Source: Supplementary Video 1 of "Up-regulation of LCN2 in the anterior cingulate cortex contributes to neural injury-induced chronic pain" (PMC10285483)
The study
The authors use spared nerve injury (SNI), in which two branches of the left sciatic nerve are tied and cut, as a mouse model of chronic pain. They study glutamatergic neurons of the anterior cingulate cortex (ACC) and the secreted protein Lipocalin-2 with slice recordings, calcium imaging, chemogenetics and pain tests.

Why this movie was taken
It belongs to the comparison of spontaneous ACC neuron activity in living, head-fixed male C57BL/6J mice. AAV-CaMKII-GCaMP6f was injected into the right ACC, opposite the injured leg, so that glutamatergic neurons express the calcium sensor GCaMP6f (green, brighter when calcium rises). Imaging was by two-photon microscopy (920 nm) through a cranial window. Left panel: sham mice (same surgery, nerves left undamaged). Right panel: SNI mice, 2 weeks after injury. Scale bar (left panel) 100 µm. The frame interval, total duration and playback speed are not given.

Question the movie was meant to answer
What spontaneous calcium activity do ACC glutamatergic neurons show in sham and in SNI mice, and does it differ between them?

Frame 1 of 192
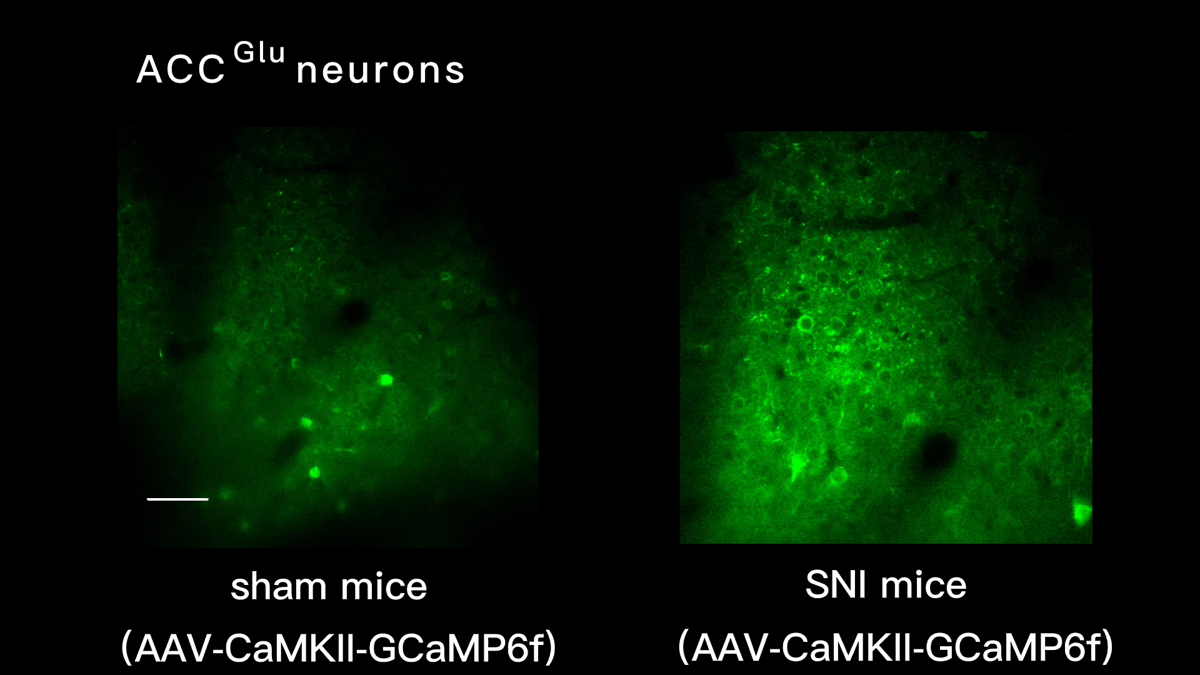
The ACC's glutamatergic neurons, mostly pyramidal cells, integrate nociceptive and affective input from thalamus and other cortex, and send output to regions that shape how unpleasant pain feels. When such a neuron fires, voltage-gated channels admit calcium, GCaMP6f binds it and brightens, then dims over hundreds of milliseconds as pumps and buffers clear the calcium. Each flash therefore reports a spike or, more often, a burst. The movie asks whether nerve injury two weeks earlier has changed this ongoing firing without any applied stimulus; other work in neuropathic models often finds ACC hyperexcitability.

At this moment most neurons in both mice look quiet or only modestly loaded with calcium. In the SNI cortex many somata appear as thin rings around dark nuclei, because the sensor stays in the cytoplasm, within a dense neuropil of labelled dendrites and axons; one ring and a few deeply filled somata stand out. The sham field has fewer visible somata, with three conspicuously bright, filled cells. These could be active, or could be sensor-overloaded cells with GCaMP in the nucleus. Unlabelled blood vessels cross both fields as dark gaps. The brighter SNI neuropil cannot yet be read as greater activity, since expression, depth and window clarity also set baseline; only changes over time can show firing.

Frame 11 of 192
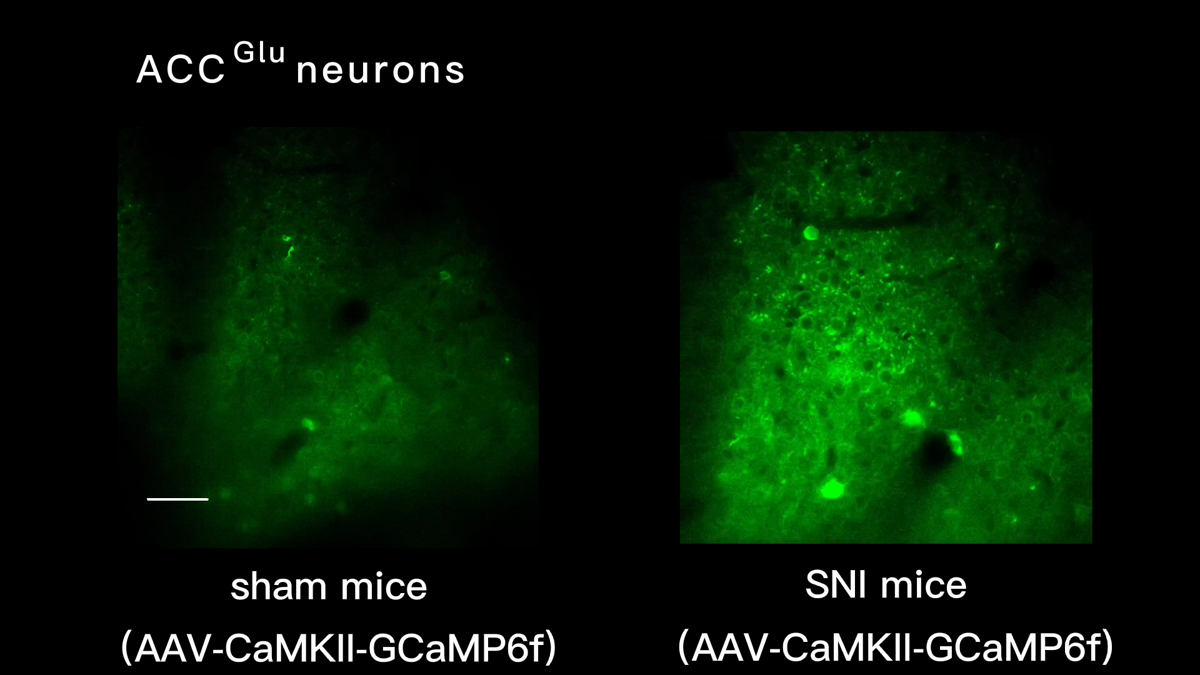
ACC glutamatergic neurons in both mice fire in brief, scattered episodes, with different cells taking turns rather than the whole network rising together. In the SNI cortex, a soma beside the horizontal vessel flares, falls back to a faint ring or less, and flares again, three times in all. A deeper soma also flares, subsides and returns, now alongside two cells bordering the round vessel. These repeats suggest recurrent bursts: calcium enters during spiking and is cleared between episodes. The four cells bright together now could share excitatory input, or coincide by chance.

Sham neurons have an equally broad episode. About eight load within two successive images, first a pair above the lower vessel with cells around the upper vessel, then a group on the far flank, several of them very bright. The upper vessel's outline changes in the first of these images, so a depth shift may have exposed part of the group. The conspicuous cells seen at the start dim and, in some cases, re-brighten, so most were firing rather than permanently overloaded with sensor. A short process is now loaded without an obvious soma, probably a dendrite or axon whose cell body lies out of plane.

No difference in firing rate is established yet.

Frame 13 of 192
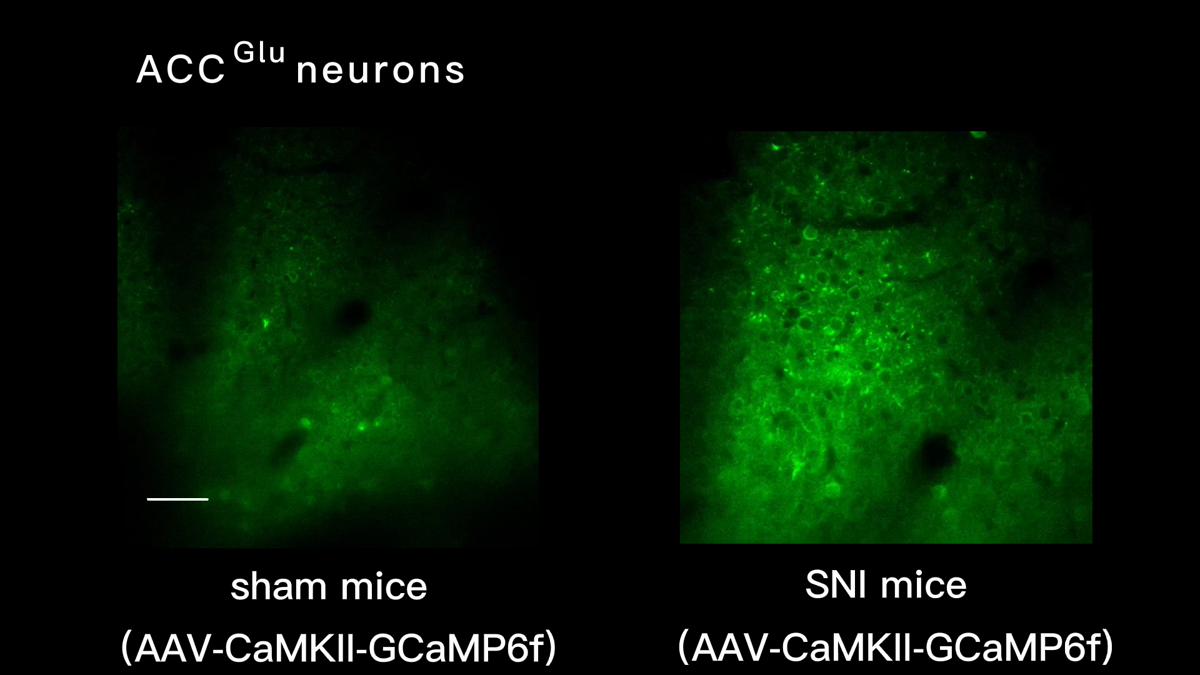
The SNI neurons that were bright together are now falling quiet, but at different times. The soma beside the horizontal vessel and the cell on the far side of the round vessel dim first; the deep soma and the cell on the near side stay loaded a little longer, then fade too. This staggered ending suggests that each neuron's burst has its own duration, which weakens the case for one tightly synchronised event, though shared input could still have started them. As spiking stops, pumps and exchangers probably clear the calcium, leaving the deep soma only faintly visible.

Activity passes to other elements: a soma near the SNI field's edge flares only briefly, then a branched process near the deep soma brightens, probably a dendrite. In sham cortex, the earlier process dims while a small cell or process and two compact spots light up; the sham image is then held, so how long they fire cannot be judged. SNI neuropil remains bright while its somata quiet, so much of that brightness is probably baseline rather than synchronous firing.

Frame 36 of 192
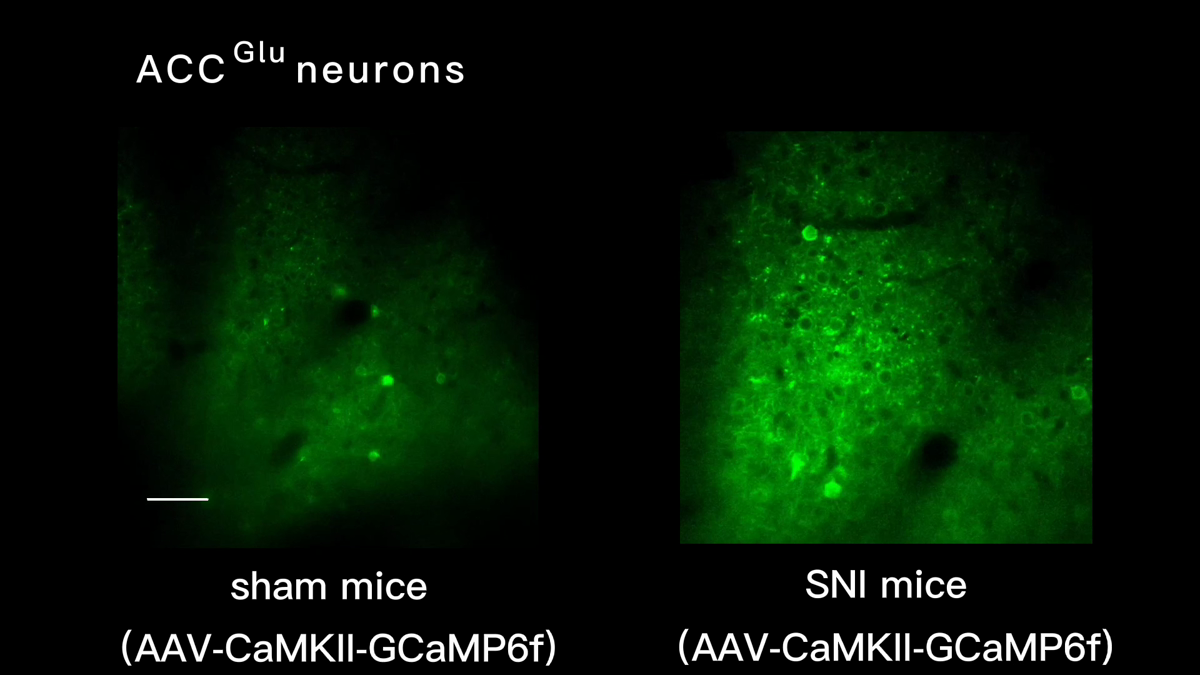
A few SNI neurons fire again and again, in changing combinations. The deep soma brightens with two cells bordering the round vessel and a soma near the field's edge. It falls quiet with the far-side vessel cell, while the near-side cell stays loaded longer and later flares again. Next, the soma beside the horizontal vessel flares so strongly that its ring appears filled, and sinks back. The deep soma then gives a flash as large as its earlier ones as the edge soma brightens again, and the horizontal-vessel soma refires. By now the deep soma, the horizontal-vessel soma and the branched neighbour are loaded together, so their bursts can overlap. Shared input to the deep and edge cells is possible, but two coincidences cannot prove it.

During its large flash, the deep soma appears continuous with a bright process, probably its dendrite, loaded by back-propagating spikes or synaptic calcium entry. The neighbouring branched element, which I called a dendrite, flares repeatedly with a body-like swelling and may be a small neuron.

Sham cortex is mostly quiet at first, then several compact cells light, up to five together; one persists while others swap. Activity is thus sparse in both animals, with the larger somatic transients in SNI over this stretch.

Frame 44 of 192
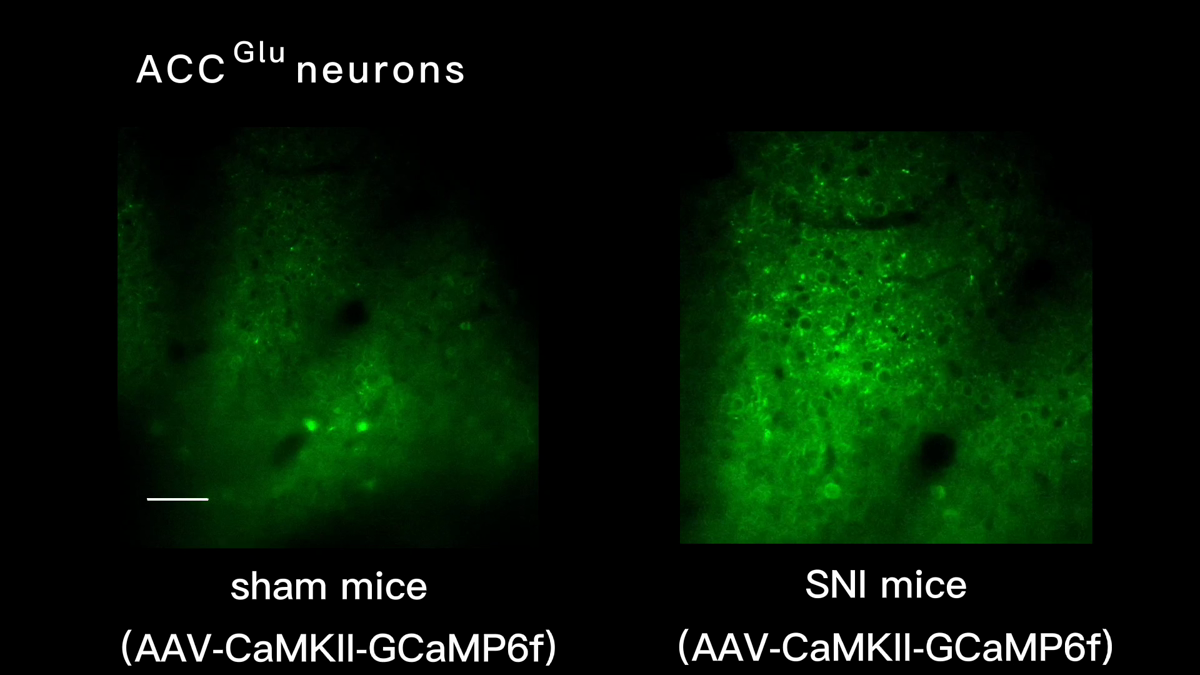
The SNI neurons keep bursting in turn, and the deep and edge somata now separate. The deep soma stays loaded after the horizontal-vessel soma and its branched neighbour fade, then falls nearly silent. The horizontal-vessel soma next fires hard enough to look filled, together with a cell below the round vessel; by the following image both have largely faded, and the near-side vessel cell and scattered fine processes light instead. The edge soma later fires strongly while the deep soma is still faint, and the deep soma brightens again only modestly as the edge soma decays. This weakens my suggestion of a tightly shared drive.

With the edge soma's burst, a thick branched element flares and then fades, probably a dendrite or a neuron with its proximal dendrites. Surrounding rings hold their position, so tissue movement is a poor explanation.

Sham neurons also alternate: earlier active cells fade or return, and two compact cells now light together above the lower vessel, amid slightly brighter neuropil, perhaps from shared local input. Some consecutive sham images look nearly identical, so the persistence I noted there may partly reflect repeated frames.

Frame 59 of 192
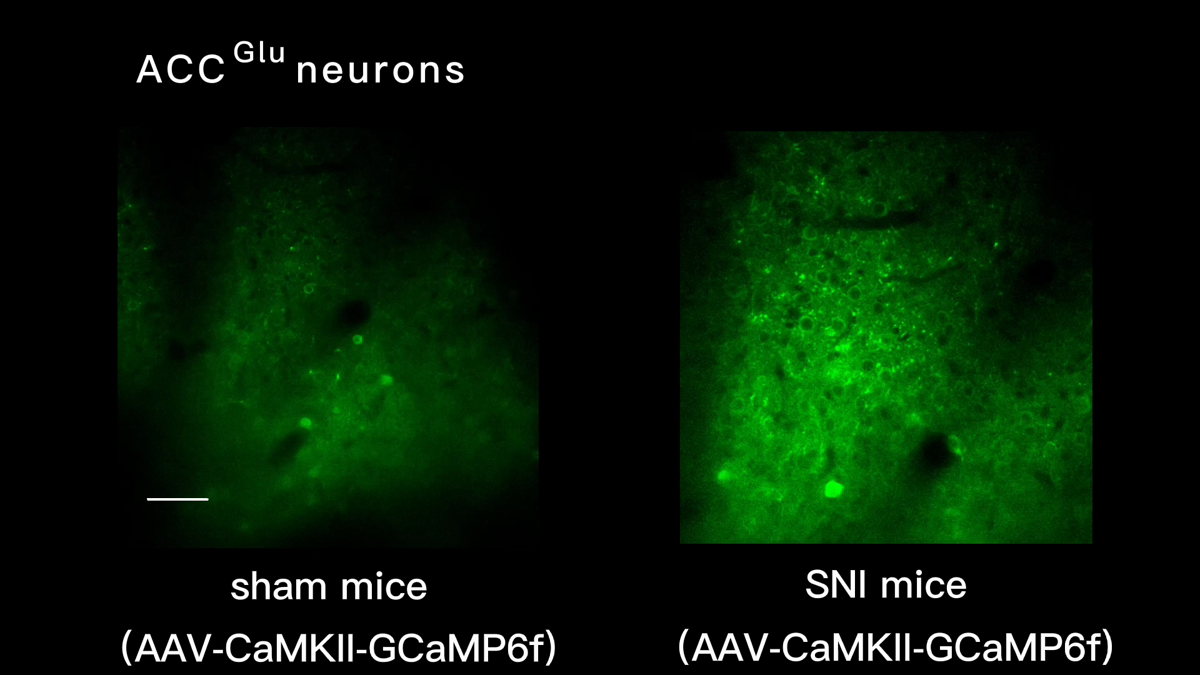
SNI neurons keep bursting repeatedly, sometimes in turn and sometimes together. As the deep soma sinks back to a faint ring, the horizontal-vessel soma flares until it looks filled, then stays partly loaded as the branched neighbour and the near-side vessel cell brighten. The deep and horizontal-vessel somata next load in the same image, so inhibition need not keep them apart; independent rhythms would do. Both quieten, and finally the deep soma fires hard enough to look filled. With it come a cell on the far side of the round vessel and a soma on the flank opposite the edge cell I had followed. That edge cell stays silent, so the drive I suggested it shares with the deep soma must be loose or absent.

Between bursts, a tuft of fine processes at the left of the SNI field lights without an obvious soma and vanishes, probably dendritic or axonal calcium.

Sham neurons also change turns: the earlier pair gives way to several cells loaded together, one very strongly, which fires again as the others fade; after near silence, three cells light together. Sham cortex is clearly active, so any difference is one of degree and remains unquantified.

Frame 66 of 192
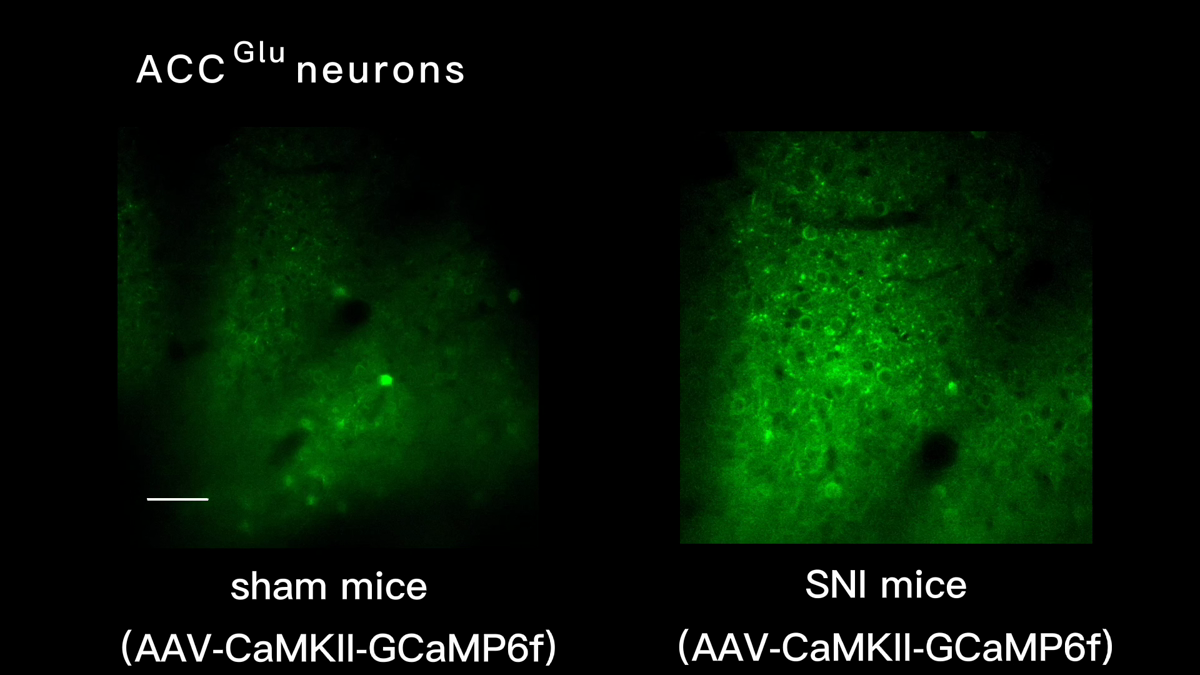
Activity in the SNI cortex passes through a wider set of neurons than the handful I had been following. The deep soma's strong burst ends together with those of the flank soma and the far-side cell, which allows a shared drive without showing one. The near-side cell by the round vessel then loads with calcium, along with fine processes beyond the vessel. As it fades, three somata beyond the vessel light together, one of them the cell below it that has burst before, while the horizontal-vessel soma gains a modest crescent of cytoplasmic calcium and an elongated process, probably a dendrite, lights on the opposite side. By now those three are nearly silent and a small compact cell above the vessel is active. Local excitation could recruit such changing groups, but a single joint flash cannot show that they are connected.

In sham cortex, one of the three co-active cells strengthens and is bright in image after image while its partners fade. It is joined for one image by an angular cell across the field, as bright as many SNI bursts, and by two cells below the lower vessel; weaker flashes surround it. Repeated images in both panels still prevent reliable burst timing.

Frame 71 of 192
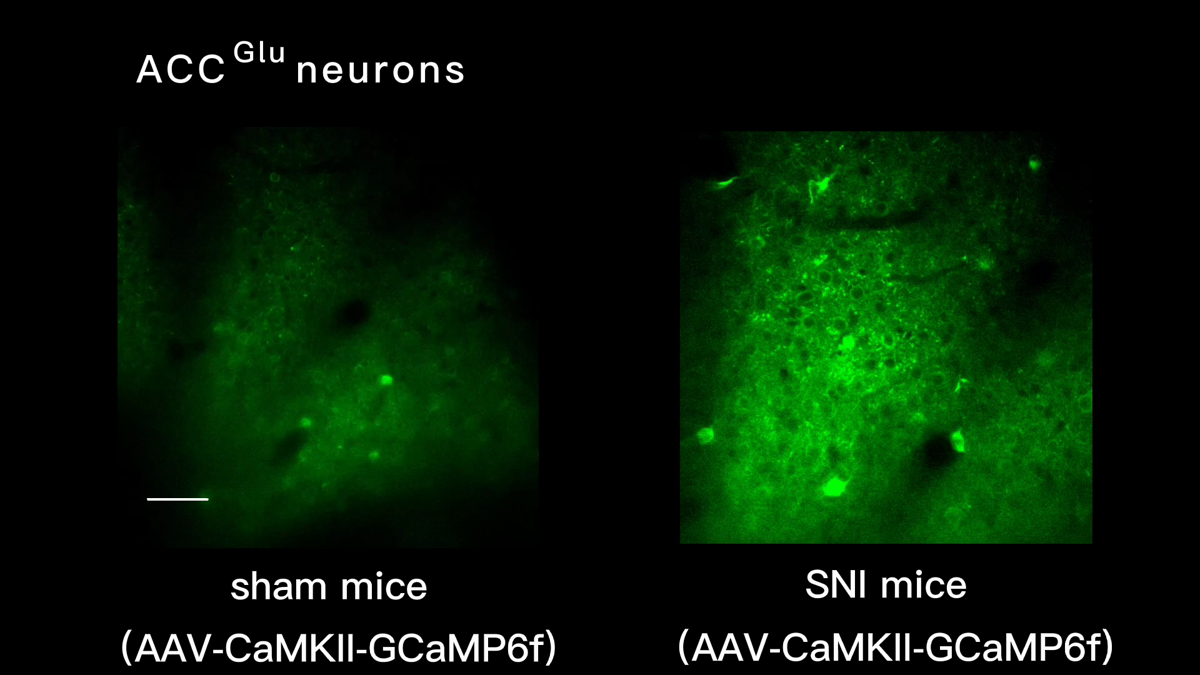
Activity in the SNI cortex passes from one set of neurons to another, but the tissue itself also moves. First the horizontal-vessel soma bursts hard enough to look filled, while the branched element near the deep soma and a cell below the round vessel load with calcium and the deep soma stays a faint ring. Then, in one step, the deep soma flares with a cell hugging the round vessel, a central soma, several branched processes and a flank soma not seen before. Many resting rings are replaced in that step and the whole field slides by a few micrometres, so the focal plane has changed, probably through brain movement. The new soma and processes may simply have come into view, and the horizontal-vessel soma, whose resting ring has gone, may be out of plane rather than silent. The deep soma and the vessel-hugging cell were already known, so their brightness is better evidence of firing.

In sham cortex, the persistent cell dims, re-brightens and sinks again as weaker compact cells take turns around it, suggesting repeated bursts rather than one sustained discharge. The current SNI episode shows more bright elements than anything in sham here, but the change of depth spoils the comparison.

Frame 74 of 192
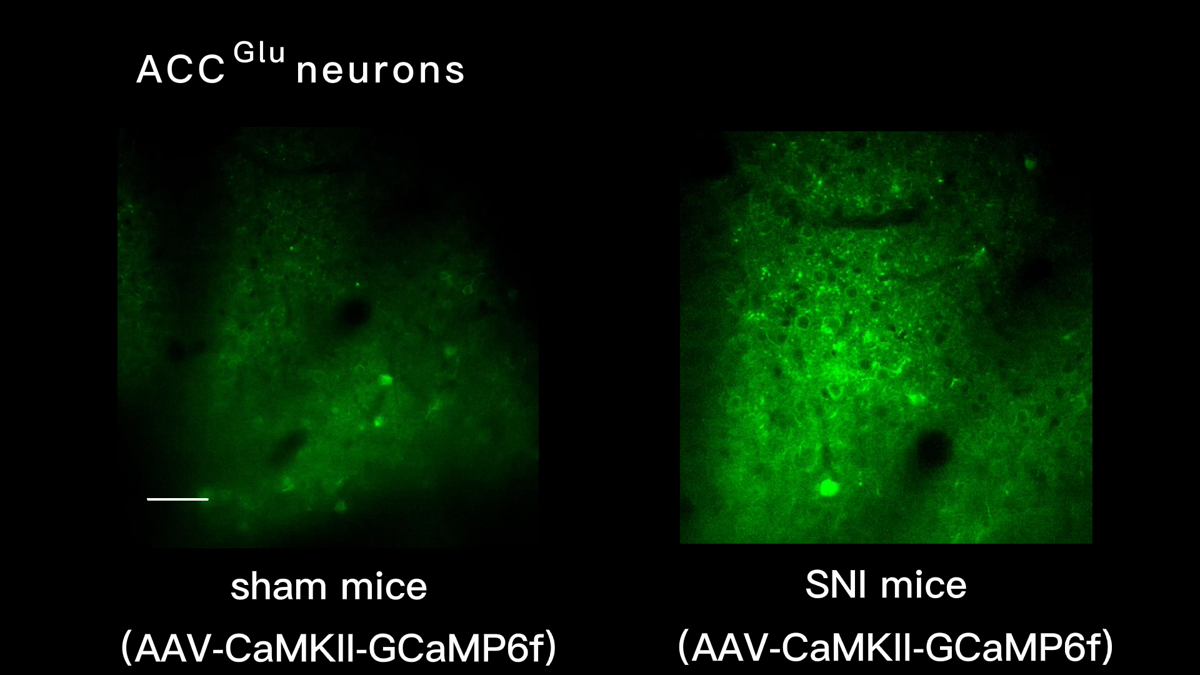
The deep SNI neuron stays heavily loaded with calcium while its companions vanish, and the whole scene around it changes again. The flank soma, the cell hugging the round vessel and the branched processes near the horizontal vessel disappear in one step. A soma on the near side of the round vessel lights, but it lies roughly 30 µm farther from the vessel than the near-side cell I followed before, so it is a different neuron. At the same time, a different set of resting rings and fine processes appears and the round vessel's outline changes. Calcium clearance cannot rearrange silent cells and vessels, so the tissue has probably shifted further in depth, perhaps with brain movement. The deep soma's persistence still fits continued firing, but part of the last episode's wide recruitment, and the loss of the horizontal-vessel soma, may reflect which cells were in focus.

In sham cortex, the persistent cell remains loaded as its two lower partners fade, a cell just below it lights and several weaker ones appear, consistent with changing turns, though a ring near the upper vessel also fades, so a small shift is possible here too.

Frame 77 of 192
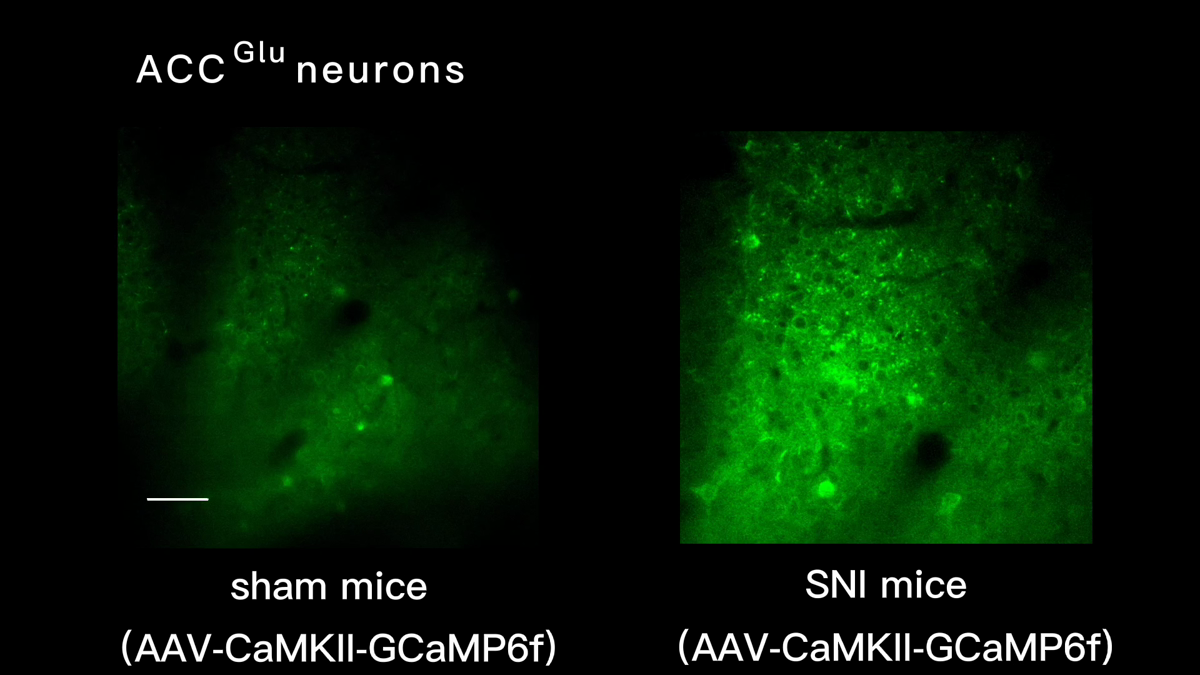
The SNI neuron deep in the field remains loaded with calcium, slightly less than before, while a different set of cells appears around it. In one step, a soma on the field's flank turns bright, a pyramidal-looking cell and an angular cell below the round vessel show as pale outlines, and a short process lights beside the deep soma. Fine processes and resting rings in the central neuropil disappear together, so the focal plane has probably shifted again. The two pale cells may simply have come into focus; the bright flank soma is a better candidate for a burst. The deep soma and the near-side cell by the round vessel persist across the change, which fits continued firing, although the near-identical images that follow add no independent evidence of duration.

Sham neurons change turns later: the persistent cell stays lit, its lower partner vanishes as a neighbouring compact element brightens, and cells beside the upper vessel and at the field's edge light weakly. Activity is therefore still sparse and rotating there.

